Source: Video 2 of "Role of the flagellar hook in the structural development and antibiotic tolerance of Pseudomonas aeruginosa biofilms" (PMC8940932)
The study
The authors delete flgE, the gene for the flagellar hook protein, in the bacterium Pseudomonas aeruginosa MPAO1, and compare the mutant with the wild type in growth, surface adhesion, biofilm formation and response to antibiotics.

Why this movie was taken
It follows the ΔflgE mutant growing on the glass of a microfluidic flow chamber; a companion movie shows the wild type. Bacteria were first injected for 1 h to let them adhere, then replaced by sterile M9 medium with glucose, flowing at room temperature. No antibiotic is present. Single panel, bright field on an inverted microscope, no fluorescent marker: grey levels show only how cells and biofilm affect transmitted light. The printed clock runs from 0.0 to 40.8 hours; in the paper time zero of growth is the end of bacterial injection. The frame interval is not stated. Scale bar 100 µm.

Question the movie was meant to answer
How do adhered cells lacking the flagellar hook protein colonise the surface over time under flow, and what form does the biofilm take?

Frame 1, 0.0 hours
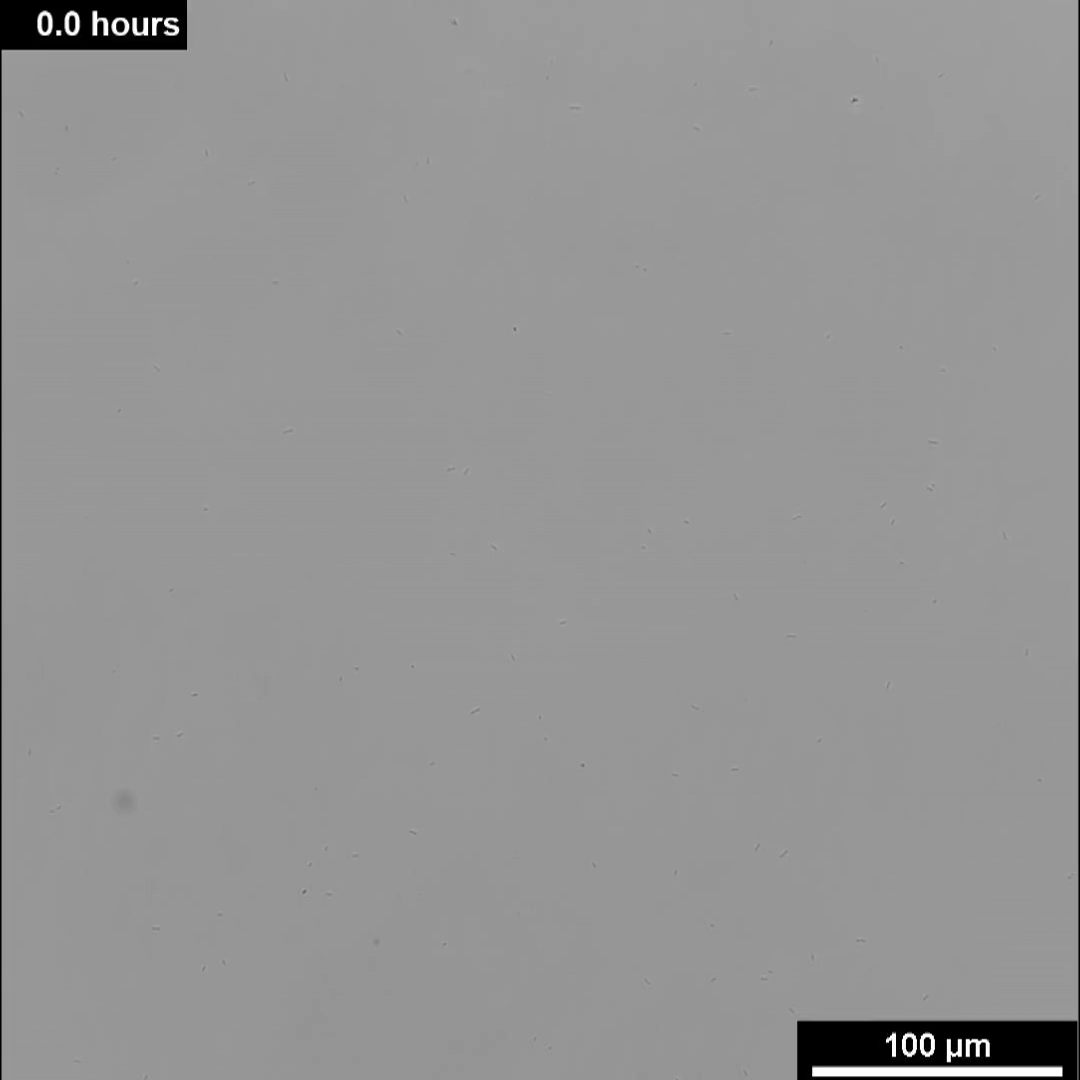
Pseudomonas aeruginosa is a rod that normally swims with one polar flagellum. FlgE forms the hook, the flexible joint that passes torque from the motor in the cell envelope to the long external filament. Without it, a functional filament cannot be built, so these ΔflgE cells should be unable to swim and must have reached the glass by sedimentation, diffusion and flow. They should still have type IV pili for holding on and twitching, and in this species exopolysaccharides, proteins and extracellular DNA typically bind cells into a matrix. Flowing medium brings glucose and oxygen and carries off loosely held cells, so the biofilm should arise largely from attached founders and their descendants. The experiment asks whether such founders can spread evenly over the surface or instead pile up into local clusters.

At time zero the population is at the founder stage: roughly a hundred rods, a few micrometres long, lie scattered across a field about 400 µm wide, mostly alone and pointing in various directions. A few longer or paired rods are probably cells close to division. No microcolonies are present and nearly all the glass is bare, so adhesion has succeeded without a working flagellum, though sparsely. One frame cannot show which cells are firmly attached or moving.

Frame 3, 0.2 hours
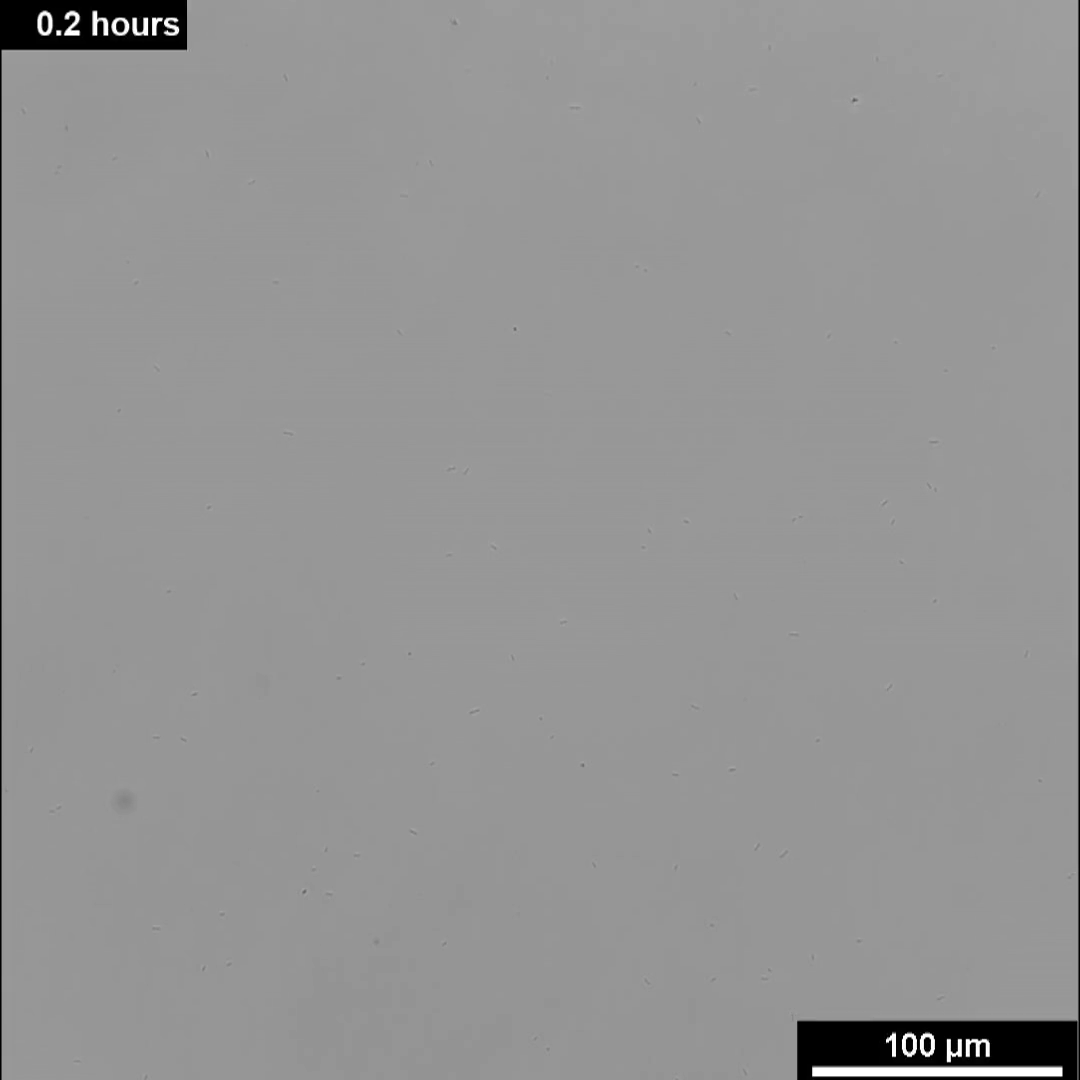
Most ΔflgE founders are already held firmly enough to withstand the flow: over about 12 minutes the majority keep both position and orientation, which answers in part the earlier question of which cells are attached. A minority are less fixed. Several shift by roughly 2–5 µm, about one or two cell lengths, and a few swing to a new angle, as if held at one pole.

These small steps go in different directions, so drift with the flow alone explains them poorly. Since these cells should lack a working flagellum, type IV pili that extend, grip the glass and retract are a likely cause. Weakly tethered cells being rocked by flow remain possible, and two time points cannot separate the two.

The founders show no clear division or clustering, and the population stays sparse. That is expected, because at room temperature in minimal medium one generation should take much longer than this interval.

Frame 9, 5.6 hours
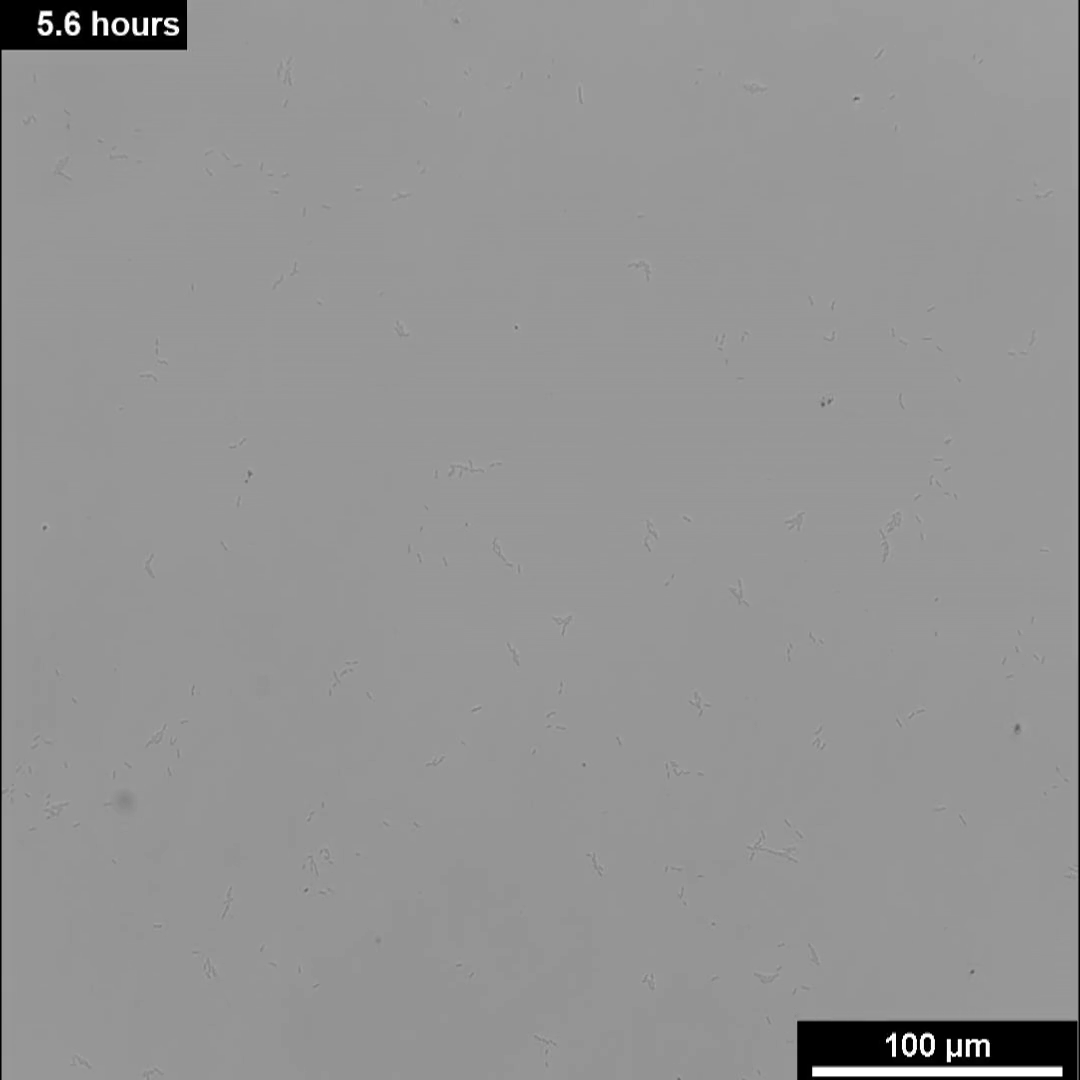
The attached ΔflgE founders have switched from holding on to multiplying, and about half of the rods now lie in small clusters. Many sites that held one rod at 0.2 hours carry a branched or zigzag group of about four to eight cells, so these groups are probably clones rather than cells that gathered. Total rod area rises nearly fourfold in 5.4 hours, or about two doublings, roughly one every two and a half to three hours including any lag. The divisions themselves fall between frames.

The bent, Y-shaped arrangements suggest that sister rods stay close after division and are pushed aside as they elongate. Other groups are looser, with cells a few micrometres apart, which fits short type IV pilus-driven crawling, though flow could also displace daughters.

Cohesion is uneven. About 120 rods are still single, as many as there were founders, and about 40 more sites hold only two or three. Some may be founders that have not divided, but others stand where no founder was, so some daughters have probably separated or new cells have settled. Most of the glass remains bare, with under 1% covered. Clonal growth in place therefore sets the pattern so far, with some spreading already under way.

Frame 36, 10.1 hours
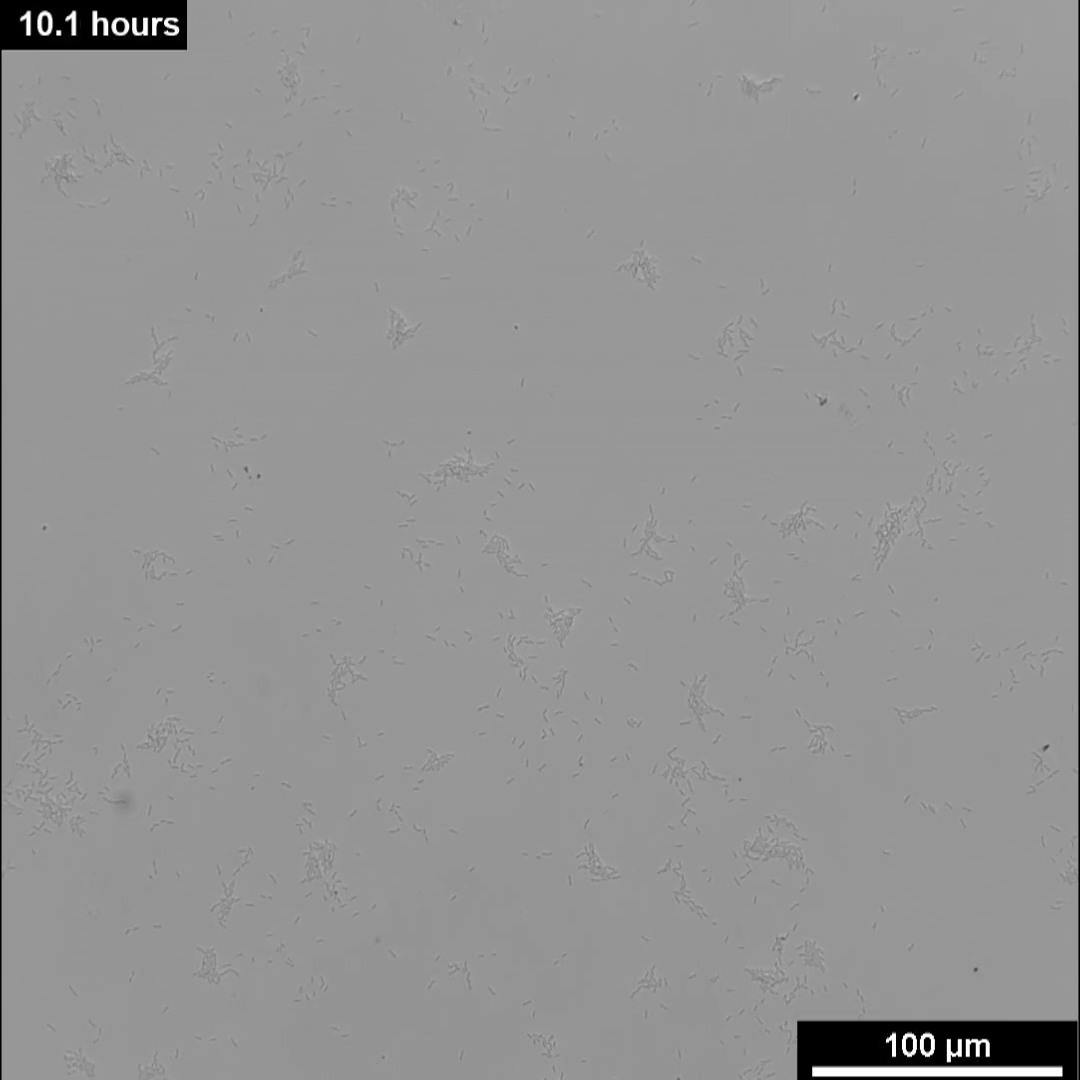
The ΔflgE population is now colonising the glass in two ways: clones thicken where their founders attached, and single cells spread between them. Many groups of four to eight have become compact, irregular patches of roughly 10 to 40 rods. Total rod area again rises nearly fourfold, about two doublings in 4.5 hours, which fits the generation time estimated earlier. Most patches still look one cell deep, so daughters mainly push outward; the densest may be starting to stack. Some lineages lag or remain loose, probably because their daughters move apart or leave.

Lone rods increase steadily through the whole interval, more than doubling, and many lie tens of micrometres from any patch. Since these cells should be unable to swim, they could be daughters shed here or upstream and re-deposited by flow, rods dividing on the glass, or cells crawling away with type IV pili. In a typical ten-minute step about four rods appear more than 10 µm from any earlier cell and about four vanish in the same way. Long-range settling and loss therefore roughly cancel, so division and short moves on the glass may supply most of the net rise. The images do not trace each cell's origin, but surface spread no longer depends only on clones expanding in place.

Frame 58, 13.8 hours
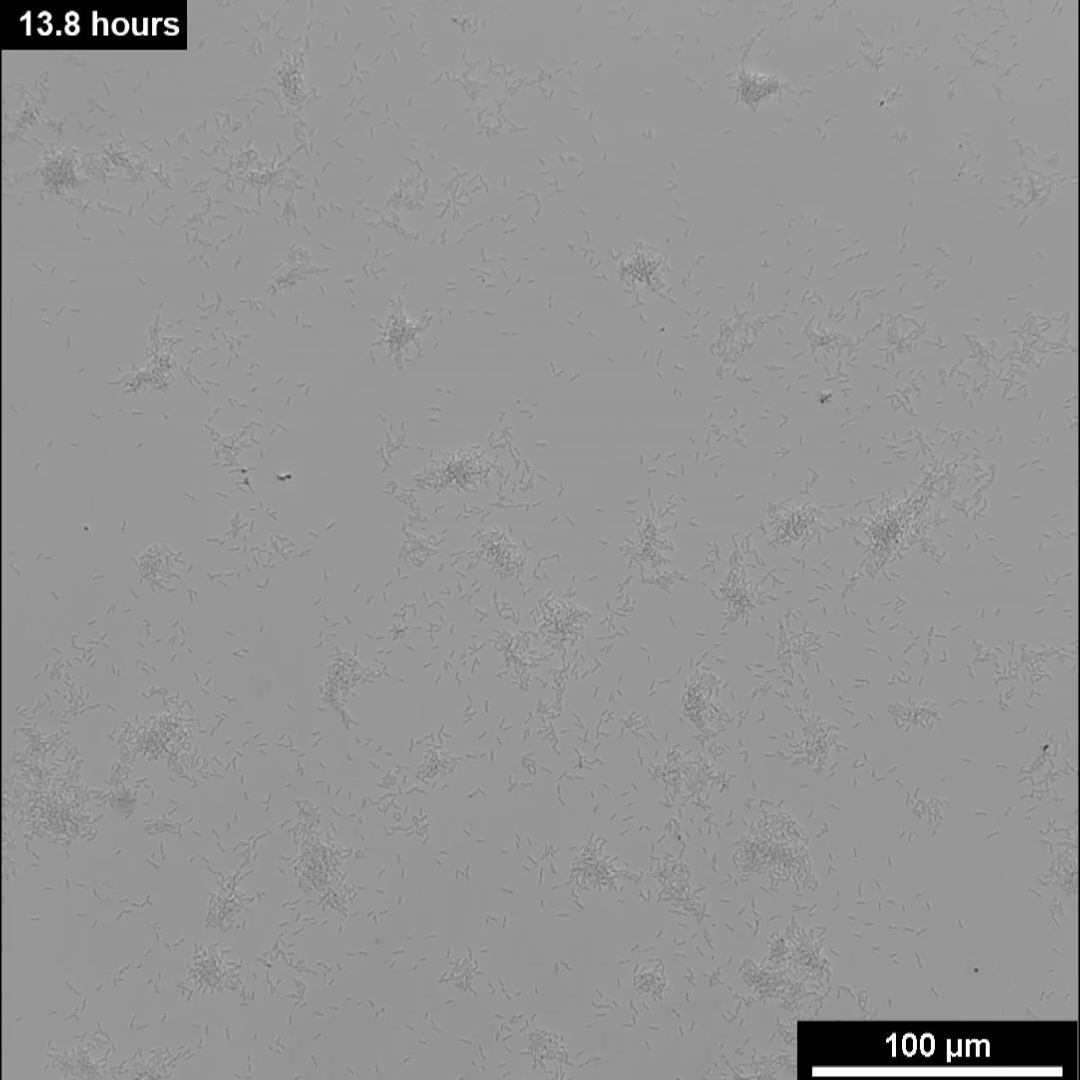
The ΔflgE clones are beginning to build upward as well as outward. Most founder patches keep their positions and enlarge steadily, and from about 12 hours several develop darker, crowded cores where individual rods are hard to trace, surrounded by a fringe of cells still lying flat. This fits overlapping cells scattering more light, so it strengthens the earlier hint of stacking. Probably daughters in the middle, hemmed in by neighbours and held by adhesion or matrix, are squeezed off the glass, though bright field cannot measure height or show matrix. Other clones stay broad and loose, so cohesion still varies between lineages.

Meanwhile lone rods increase about 1.6-fold and dot more of the formerly bare glass, narrowing the gaps between clones; some neighbouring patches are starting to touch. Total rod area rises nearly threefold, so clusters now gain cells faster than the single population does. Many rods nevertheless remain single rather than forming pairs or clusters, which suggests continuing arrival or separation after division. Shedding with re-deposition and pilus-driven crawling are both possible.

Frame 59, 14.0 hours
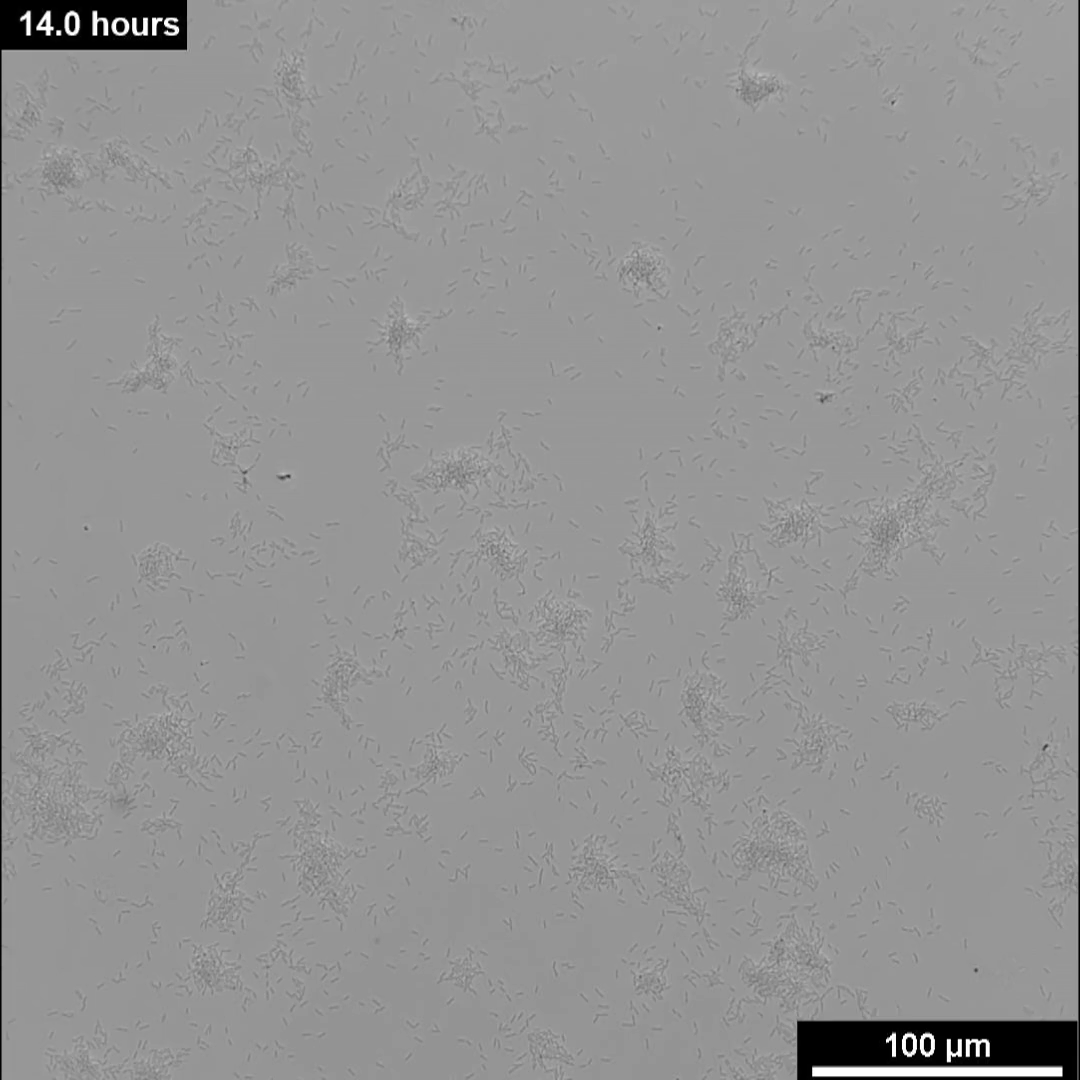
The ΔflgE biofilm is now a stable framework of clones with a looser, mobile population around it. Over about 12 minutes the crowded cores keep their positions and outlines, with no clear gain in area or darkness. At the two-to-three-hour generation estimated earlier, cell number should rise by only about 5–7%, too little to see, so this interval neither supports nor weakens the case for stacking.

The visible activity is at the margins. Rods fringing several clones change angle, and short strands projecting from them alter shape, while many lone rods on the glass cannot be matched to the same position and orientation. Crowding, neighbour contact and probably matrix hold core cells, whereas edge cells and settlers have fewer attachments. Short pilus-driven crawling, or detachment and replacement under flow, could both produce this turnover. It fits the many settlers remaining single, since sisters that move or leave would rarely build a new clone.

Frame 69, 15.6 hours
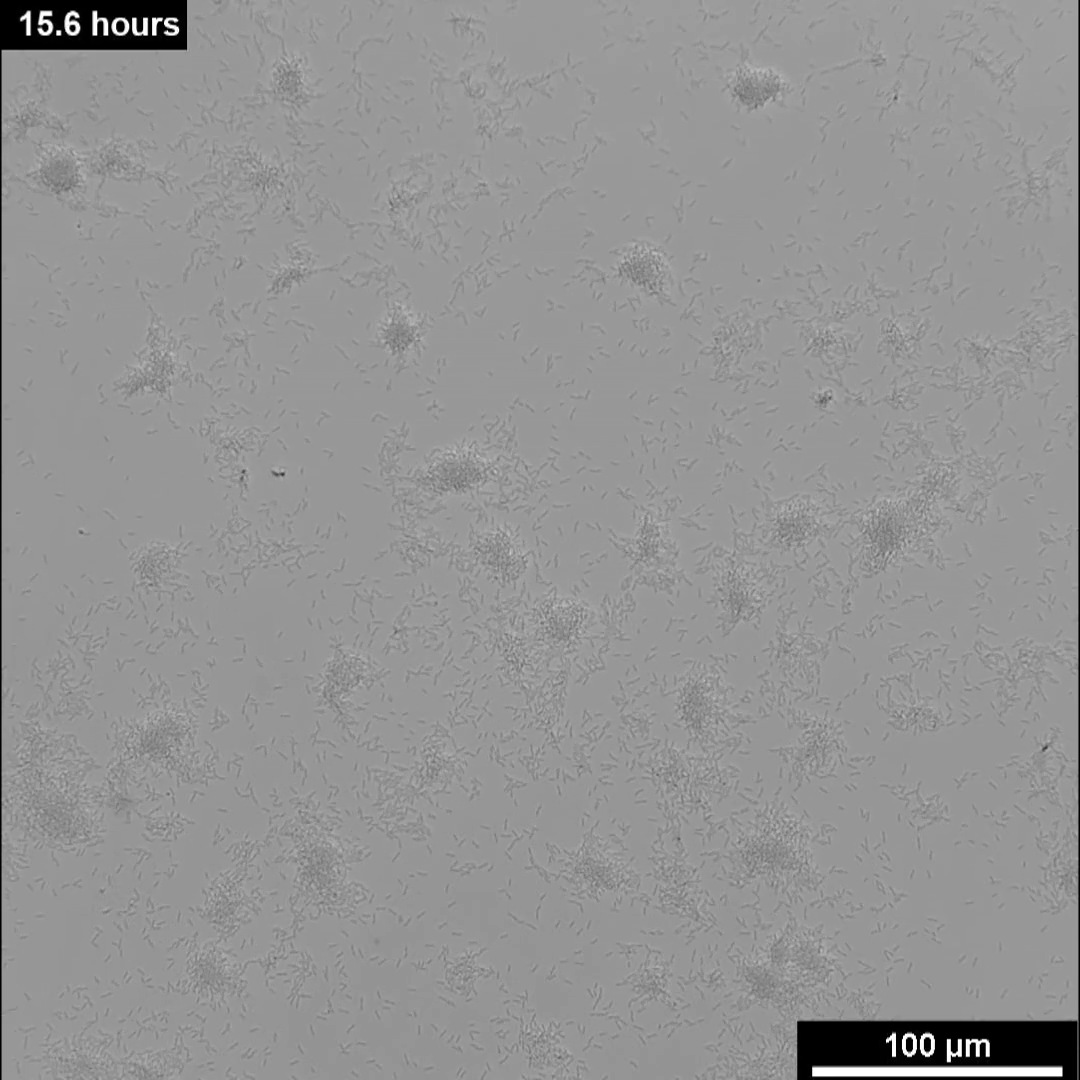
The ΔflgE clones are spreading and thickening at the same time. Over 1.6 hours the footprints of several clones grow by about 1.4- to 1.6-fold in area, and their cores darken by roughly a quarter and become harder to resolve into rods. At the estimated generation time, cell number should rise by roughly 45–75%. Outward growth with some stacking therefore accounts for the expected daughters, and no large loss of cells from these clones is needed. The darkening supports upward growth, although a slight focus change could also blur the cores.

Several clones also become rounder. One starburst-shaped clone loses most of its longer projecting strands and becomes a more compact mound with short bristles, as if its edge cells had been drawn in, overgrown or released. Cohesion through matrix or pili could favour the first, but the frames do not show where those rods went.

Looser lineages behave differently: some open into diffuse patches that merge with surrounding single cells. Meanwhile, rods fill more of the gaps between clones, so dense mounds and a sparse surface layer are developing side by side.

